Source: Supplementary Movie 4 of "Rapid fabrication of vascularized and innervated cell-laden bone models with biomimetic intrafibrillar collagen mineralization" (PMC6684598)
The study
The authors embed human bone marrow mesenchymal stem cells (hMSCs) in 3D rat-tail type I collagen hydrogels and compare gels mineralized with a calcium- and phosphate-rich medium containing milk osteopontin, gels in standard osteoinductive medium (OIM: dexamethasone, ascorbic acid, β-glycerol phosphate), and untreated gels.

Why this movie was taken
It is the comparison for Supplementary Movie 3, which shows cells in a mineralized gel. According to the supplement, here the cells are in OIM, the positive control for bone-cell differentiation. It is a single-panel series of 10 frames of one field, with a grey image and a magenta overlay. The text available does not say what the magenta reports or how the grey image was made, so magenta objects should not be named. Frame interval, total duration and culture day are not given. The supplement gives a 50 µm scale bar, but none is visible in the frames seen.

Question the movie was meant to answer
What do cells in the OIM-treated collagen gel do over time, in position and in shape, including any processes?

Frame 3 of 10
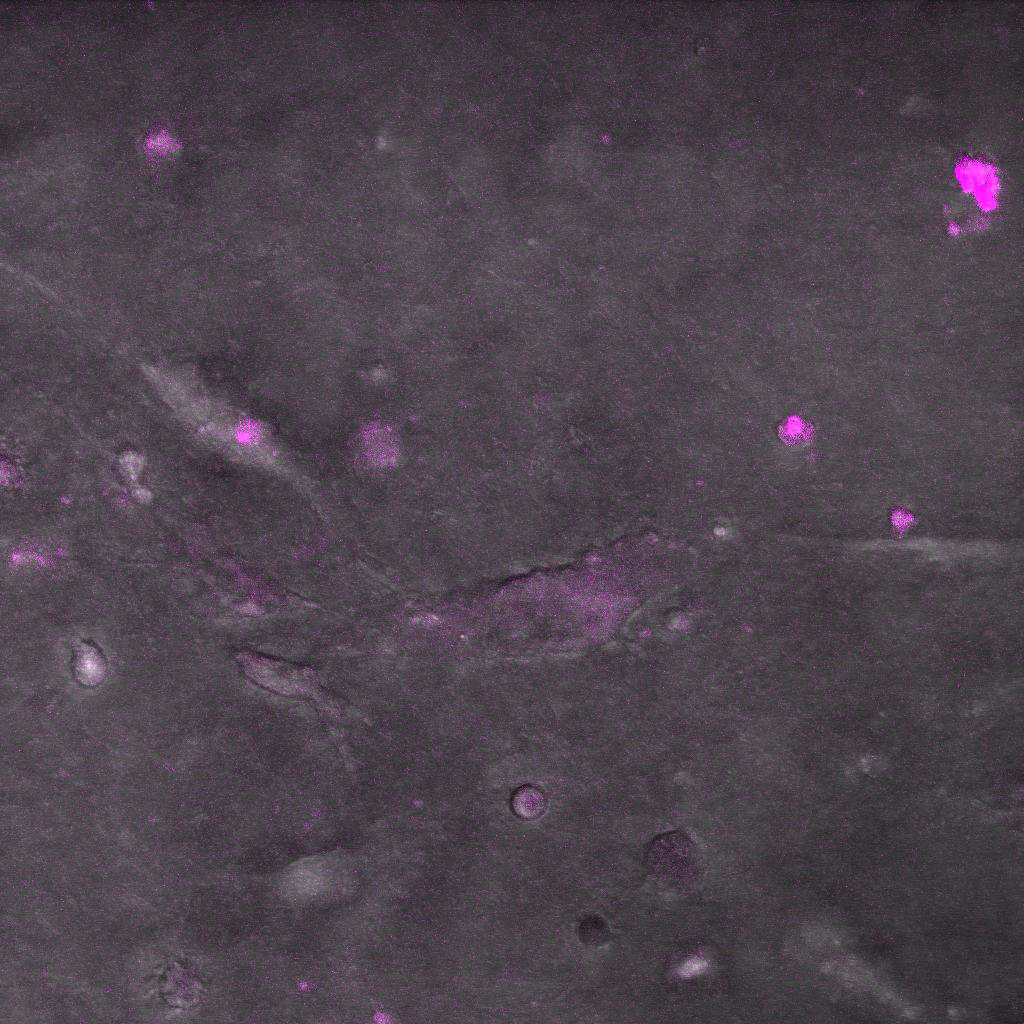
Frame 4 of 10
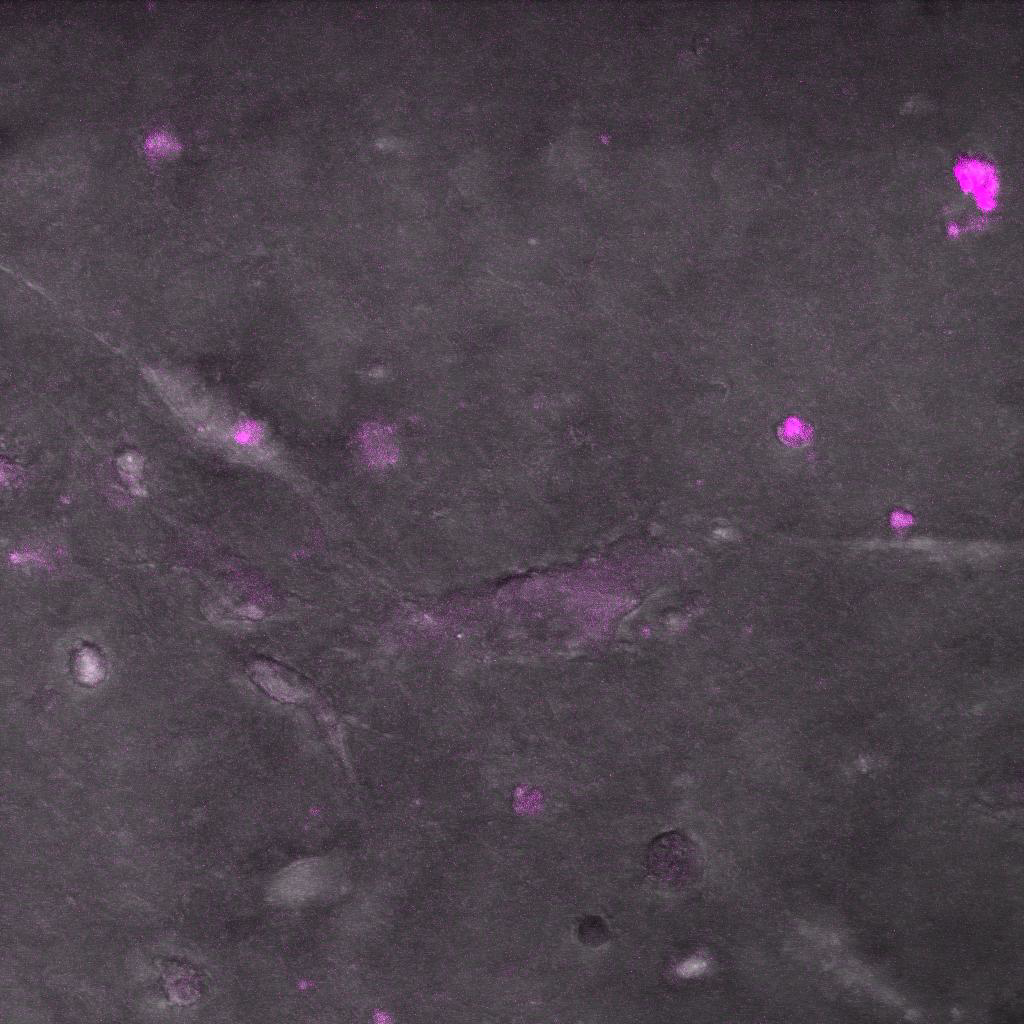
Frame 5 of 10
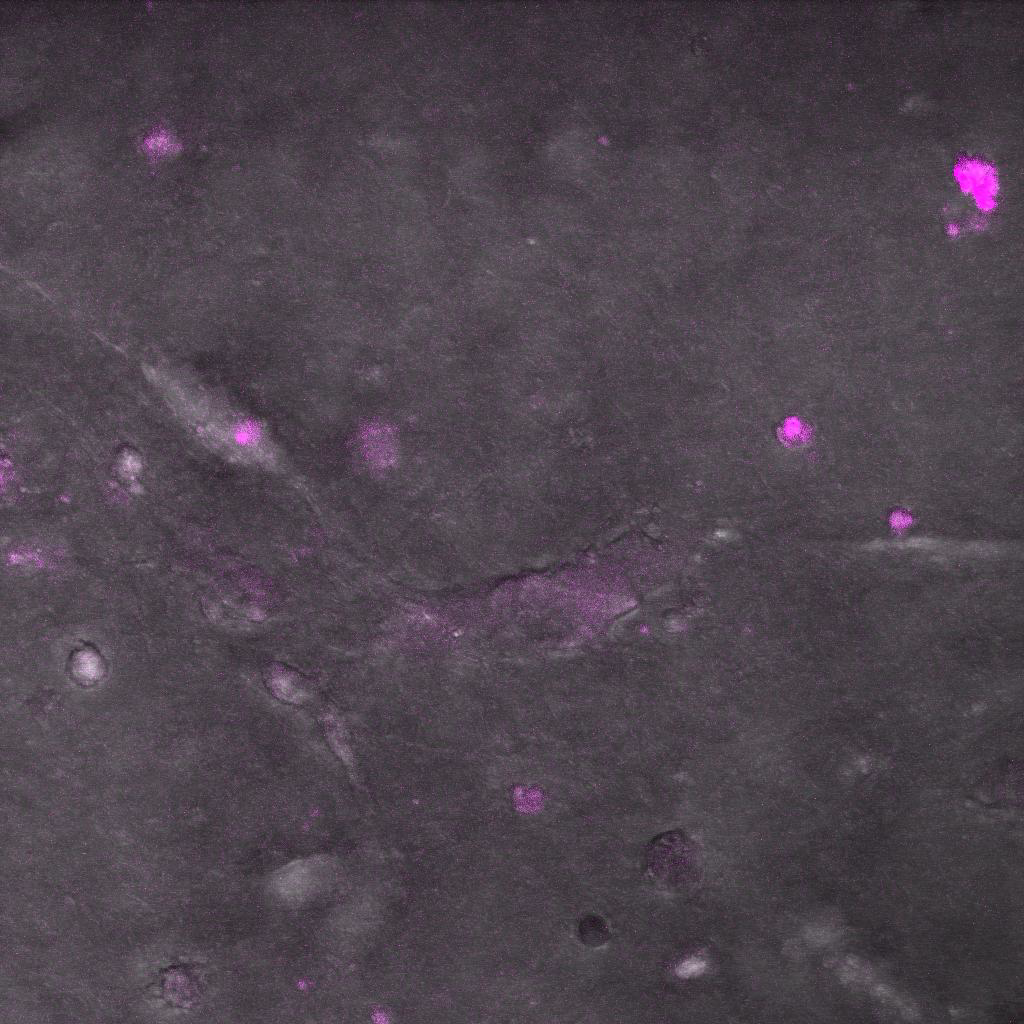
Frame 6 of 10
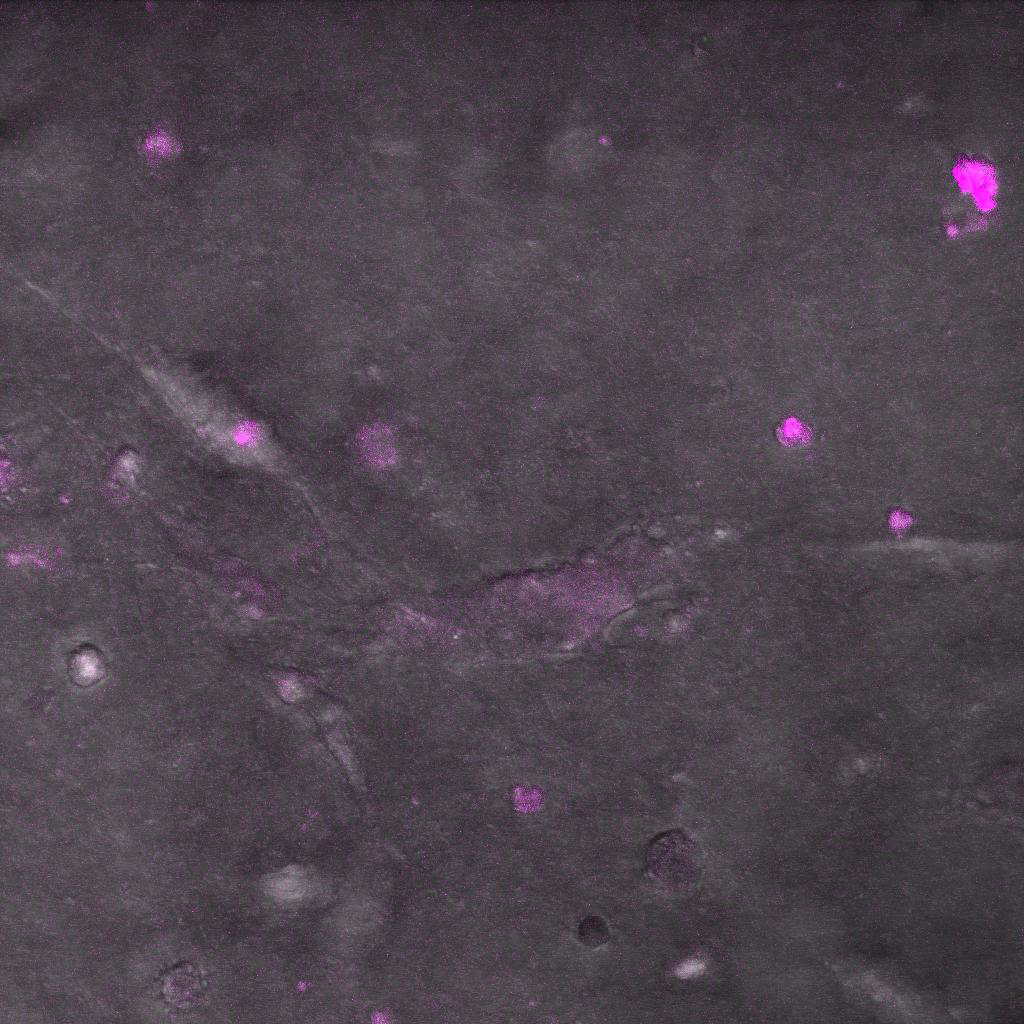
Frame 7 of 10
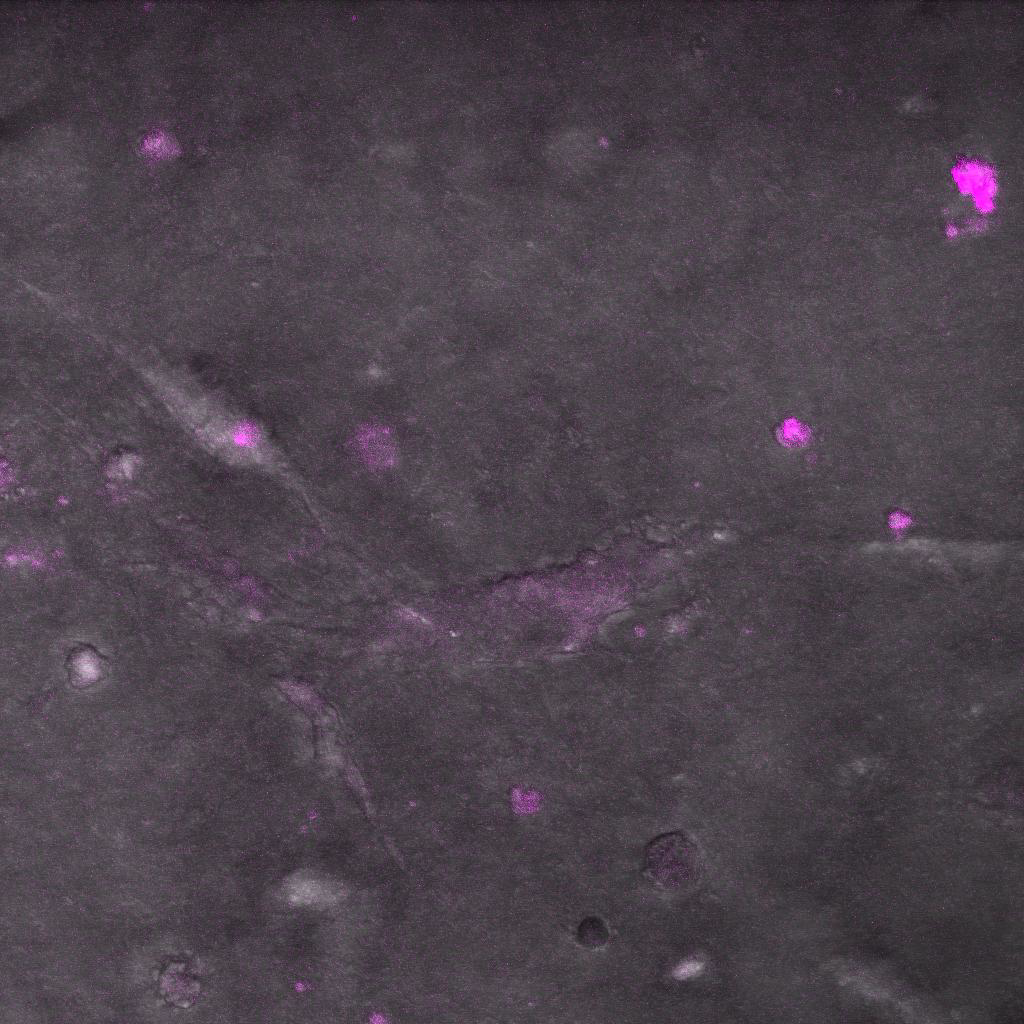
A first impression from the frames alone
A spindle draws in its rear, passes its contents through a neck, turns, then stalls with a mid-length bulge. Frames: the cell starts as an oblique spindle. Its rear shortens over frames 3-6 while a forward swelling appears past a narrow neck. In frame 7 it becomes one slender body on a steeper axis. In frames 8-10 it bunches into a mid-length oval and spreads again, with little movement of either end. One side strand of an initial fork is lost and the other persists. Knowledge: mesenchymal cells in collagen can move by rear contraction, and the nucleus often limits passage through small pores. Inference: the forked strands may be a choice of path, followed by moving the contents along the chosen process. The late oval may be the nucleus, arriving after the cytoplasm and held at a tight spot. That would make this a stepwise move limited by the nucleus rather than smooth crawling. It is the only clear net displacement of a spread cell in the field.

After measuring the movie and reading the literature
Stem cell shifts its body along one branch
In one movie, one small stem cell in a collagen gel drew in its back end, shifted its body along one of two thin branches and then slowed, which looks like ordinary crawling in a fibrous gel; whether its nucleus held it up cannot be told.

The mechanism is untested. A nuclear label, an image of the collagen pores, a z-stack or an inhibitor would be needed, and the movie has none. What follows is one cell, 1 of 4 spread cells followed in this movie, and 0 of 4 inspected in Movie 3.

Cells of this kind move in collagen by pushing out thin processes, keeping some and pulling in the rear. The peer-review file says both time-lapse movies were taken at day 7 for 90 min at 10-min intervals with a deep red cell tracker, so magenta can be read as cell dye.

The event is in the pixels. In frames 2-5 the cell sends out two strands; the rightward one disappears and the downward one persists. The bright rear body shrinks from 979 to 231 px2 between frames 4 and 8 while a lobe on the kept strand grows from 257 to 653 px2. The dye median moves forward by 49.6 px, beyond all 8 empty strips measured alike (-3.9 to 14.7 px), then stays at 119-123 px. The body axis turns from about 26-42 to 55-60 degrees. Drift is a few pixels.

Some measurements go against the first reading. No frame shows a body inside the neck; the switch falls between frames 6 and 7. The rear dye peak still creeps forward late, 99 to 128 px, while the rearmost dye points fall back. Most path dye, 59-65%, lies behind the late oval, so 'nucleus after cytoplasm' finds no support. One measurement also goes against my own first view that the oval excludes dye: it is above gel level in frames 7-9 and much like the front process, and poor only relative to the stretch behind. It may be a nucleus, a vacuole or out-of-plane cytoplasm.

I therefore read it as ordinary migration along a kept process with rear retraction, about 75% likely. Tilting in depth remains the main rival. Dye in the path is steady over time (SD about 7%), but its baseline is uncertain.

The paper says only that cells move in the matrix. Supplementary Fig. 17 shows Movie 3, and Supplementary Fig. 15, Fig. 3 and Fig. 4 show fixed cells. The parts are in print: branched protrusions tied to migration in collagen, stepwise passage with nuclear recoil, and MSC nuclei staying behind at small pores. What is left as new is one OIM-treated hMSC doing the expected, so interest is low.

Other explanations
1) Tilt or roll in depth as the main cause (about 15%; likely as a contribution). For: the oval is bright in transmitted light but only weakly dyed, a faint halo lies beside the neck, nearby objects defocus. Against: in-plane dye moves forward far beyond empty strips, and summed path dye is steady over time (884, SD 58, about 7%; empty strips vary by SD 27-54). The absolute level is uncertain, because strip baselines differ from -542 to +308.
2) Two cells, or a second cell entering the plane (about 7%). For: two separate bright, dyed lobes in frames 5-6. Against: outlines look continuous, the front lobe grows from this cell's own strand, and the rear body shrinks as it grows.
3) Nuclear bottleneck: the oval is the nucleus held at a tight spot (about 20%, as a component of the best reading). For: oval body staying within about 10 px in frames 7-10, less dye than the stretch behind. Against: no nuclear label or pore image; dye level matches the front process; most dye is behind it.
4) Stage drift or compression artefact (under 2%). Against: drift of a few px versus about 50 px; 0 of 8 empty strips reproduce the shift.

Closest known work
Nearest opened: PMC5893312 (passages): HT1080 and WI-38 cells in 3D collagen use dynamically branched protrusions whose branching is tied to 3D migration. Same: branching strands on cells in collagen. Different: passages read do not follow one cell body down a kept branch; not hMSC.
PMC6627020 (passages): HT1080 in collagen and pores; low-speed pore negotiation, nuclear recoil, speed peaks. Same: stepwise movement in collagen. Different: labelled nucleus, measured pores, many tumour cells.
PMC6779744 (passages): human bone marrow MSC put protrusions and much of the cell body through 8 um Transwell pores while the nucleus stays behind. Same: cell type and nuclear-limit idea. Different: filters, fixed stained cells; here most dye stays behind the oval.
Abstract openings only: PMC7480866 and PMC11338266 (push-pull and rear-squeezing models; nuclear pulling and pushing), PMC10881163 (fibroblast tails retract abruptly).
Left as new: only that one OIM-treated hMSC was caught doing this.

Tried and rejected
Magenta centre-of-mass on bright spots as a drift check scattered by 15-30 px or more; replaced by patch registration, where the lower-border patch failed and was ignored. Movie 3 dye centroids were contaminated by neighbours (offsets up to about 62 px) and are not used; Movie 3 drifts about 22 px in y and 36 px in x. Oval as a dye-excluding body: weakened by gel-disc test. Bright transmitted-light body as nuclear marker: rejected (dye-rich in frames 5-6). Dye conservation: steady in time, but not proof against depth motion because the baseline is uncertain. Patch registration on the other cells gave up to about 12-15 px on in-focus cells at frame 10, including a few px of residual drift; the out-of-focus blob below gave up to 26 px and was excluded from the count because its shape changes. No physical speed: the scale bar was seen only on the Movie 3 figure.

